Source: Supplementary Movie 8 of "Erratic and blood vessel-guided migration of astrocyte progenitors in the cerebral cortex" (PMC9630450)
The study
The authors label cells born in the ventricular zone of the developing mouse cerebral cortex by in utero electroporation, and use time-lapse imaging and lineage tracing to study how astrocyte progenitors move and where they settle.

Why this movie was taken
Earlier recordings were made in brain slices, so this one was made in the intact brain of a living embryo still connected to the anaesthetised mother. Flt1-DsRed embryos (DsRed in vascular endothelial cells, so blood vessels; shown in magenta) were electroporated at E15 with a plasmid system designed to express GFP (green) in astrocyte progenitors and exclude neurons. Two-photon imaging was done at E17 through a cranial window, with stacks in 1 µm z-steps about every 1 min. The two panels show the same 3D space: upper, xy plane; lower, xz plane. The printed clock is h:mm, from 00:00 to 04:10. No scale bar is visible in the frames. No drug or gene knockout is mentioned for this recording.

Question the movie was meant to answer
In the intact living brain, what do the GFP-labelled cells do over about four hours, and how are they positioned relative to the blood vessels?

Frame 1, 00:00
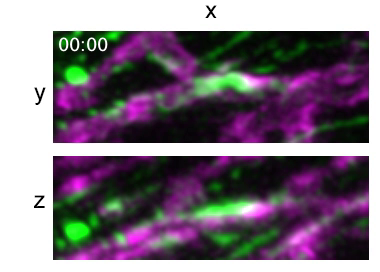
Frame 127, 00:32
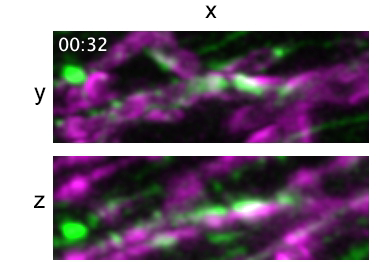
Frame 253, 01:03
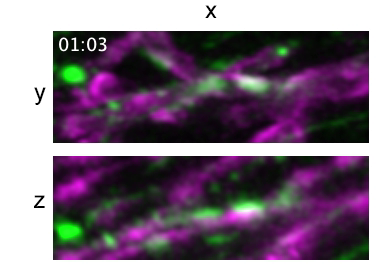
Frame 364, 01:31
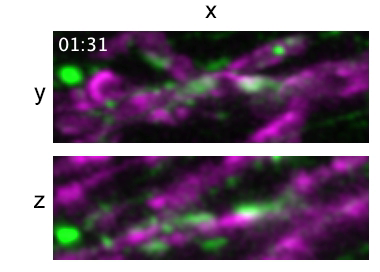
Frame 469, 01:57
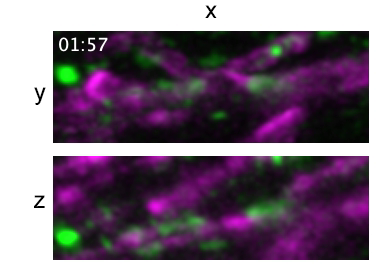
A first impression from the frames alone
One GFP-labelled stretch resolves into two bodies that disperse in opposite directions along the same vessel. Frames show a two-lobed stretch at 00:00, a clear gap by about 00:32, and two bodies about four round-cell widths apart by 03:00, with far less movement of the junction and round cell. Both stay close to the vessel axis. If a vessel simply imposed one direction, by flow or an axial gradient, neighbours should move the same way; opposite travel suggests that each cell's own polarity, or mutual repulsion, sets direction while the vessel supplies an axis. Inference: post-mitotic sisters dispersing, or contact-inhibition-like repulsion between neighbours. No mitosis is seen and sisterhood is unproven.

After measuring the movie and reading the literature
Two touching glial cells part along one vessel
In one living mouse embryo brain, a bright green stretch lying on a blood vessel opens into two bodies that move about 50 micrometres apart in opposite directions; the paper's own figure marks both with arrows but does not discuss their directions, and what sends them apart is untested.

What could not be tested comes first. Nothing in this movie shows whether the two bodies are sisters, whether contact drives them apart, or which way blood flows. The causal reading therefore stays open, and rests on one pair in vivo.

The separation itself is real, for 1 pair of 1. Green along the vessel has almost no dip at the start, partly because it is saturated, but falls to about half the weaker peak by 30 min and one fifth by 90 min, in xy and xz alike. Fitted centres go from 213 and 246 px at 20 min to 160 and 278 px at 250 min. With the Fig. 4b scale bar this is roughly 15 growing to 54 µm. Nearby landmarks shift by -11 and 0 px, so both bodies move outward under either reference.

The movement is stepwise. The left lobe creeps left, then dims while a head about 30 px ahead brightens. Is that one body or two? The left total stays level with the right body (xz ratio 0.97-1.06), while the head's share doubles to about 0.86. This favours contents moving forward within one body. Against it, the two peaks coexist for about 40 min, faint signal lay ahead earlier, and general dimming is shared. The right body also shifts into its front. Two cells, each polarised away from the other, is the best description.

Other movies give mixed evidence. In Movie 6 one connected green stretch becomes two bodies moving opposite ways along x, though mainly one travels. In Movie 5 two touching cells part with only one leaving. In Movie 10 an arriving cell stays in contact to the end. Opposite departure is thus 2 of 4 contacts, picked after viewing, which does not support a rule.

The source paper already displays the event: Fig. 4b puts two diverging arrows on these cells at four times, while its text says only that cells migrate on vessels. Supplementary Fig. 6 marks no such pair. Parting of related glia is known: OPC daughters are described as repelling after division, and astrocyte sisters space out in clones.

The finding is therefore confirmed, already shown in print, and unexplained. That neighbours can head opposite ways argues weakly against one vessel-wide direction, but chance headings, sister polarity and repulsion all remain. Many pairs of known lineage, with solitary controls and measured flow, would be needed.

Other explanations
Causes, each compatible with the description above:
1. Post-mitotic sisters leaving each other: about 35%. For: contiguous, similarly bright, and progenitors divide while migrating in slices. Against: no rounding or division seen; already elongated and saturated at the start.
2. Independent cells overlapping at the start: about 35%. For: progenitors often change direction, and opposite departure is only 2 of 4 contacts. Against: the two Movie 8 bodies leave at about the same time.
3. Contact repulsion of unrelated neighbours: about 15%. For: the gap opens from apparent contact. Against: no approach and retreat recorded, a lasting contact in Movie 10, hours of contact in Movie 5.

Alternatives to the description:
4. One moving cell plus a second object at x of about 165: about 10%. For: coexisting peaks and early faint signal. Against: conserved left total, joining tail.
5. Drift or deformation: below 5%; about 11 px against 85 px.
6. Bleaching or focus loss: below 5% as the whole cause. Dimming is real, but the peaks shift.
7. Flow imposing direction: not testable; no flow shown, and a branch is adjacent.

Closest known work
Nearest: PMC9630450 (source, opened). Fig. 4b shows the same two cells moving apart. Left as new: only the stated opposite directions, the distances and the stepwise manner, for one pair.

PMC9151716 (opened, passages read): OPC contact repulsion in culture, and cites earlier work that human embryonic OPC daughters are rapidly repelled after division, with no overt repulsion after process contact at that stage, and dependent on Pcdh15. Same idea of sisters parting; different cell type, no vessels in those passages.

PMC6814723 (opened, passages read): cortical astrocyte clones show sister-cell spacing and dispersion from fixed multicolour tracing. Same lineage and outcome; no live pair on a vessel in the passages read.

PMC8766310 (opened, passages read): repulsion tiles OPCs, while astrocytes are said to settle domains by gradual removal of overlap.

PMC12563554 (opened, one passage): adult new neurons on vessels, migration classed against blood flow in 39 interactions; different cell and age.

A search for glioma cells dividing on vessels returned no matching paper.

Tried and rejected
Windowed phase correlation of the magenta channel gave shifts of at most about 3 px while visible landmarks moved up to 15 px, so it was judged insensitive and not used (a check against). Gaussian fits at 0-10 min were dropped for saturation; broad left fits at 110-140 min reflect two peaks. Drift, deformation and bleaching were rejected as the whole explanation. A separate late left object was tested by intensity conservation and made less likely, not excluded. Movie 6 component centroids depend on one threshold, and merging or splitting of components does not prove cell number.

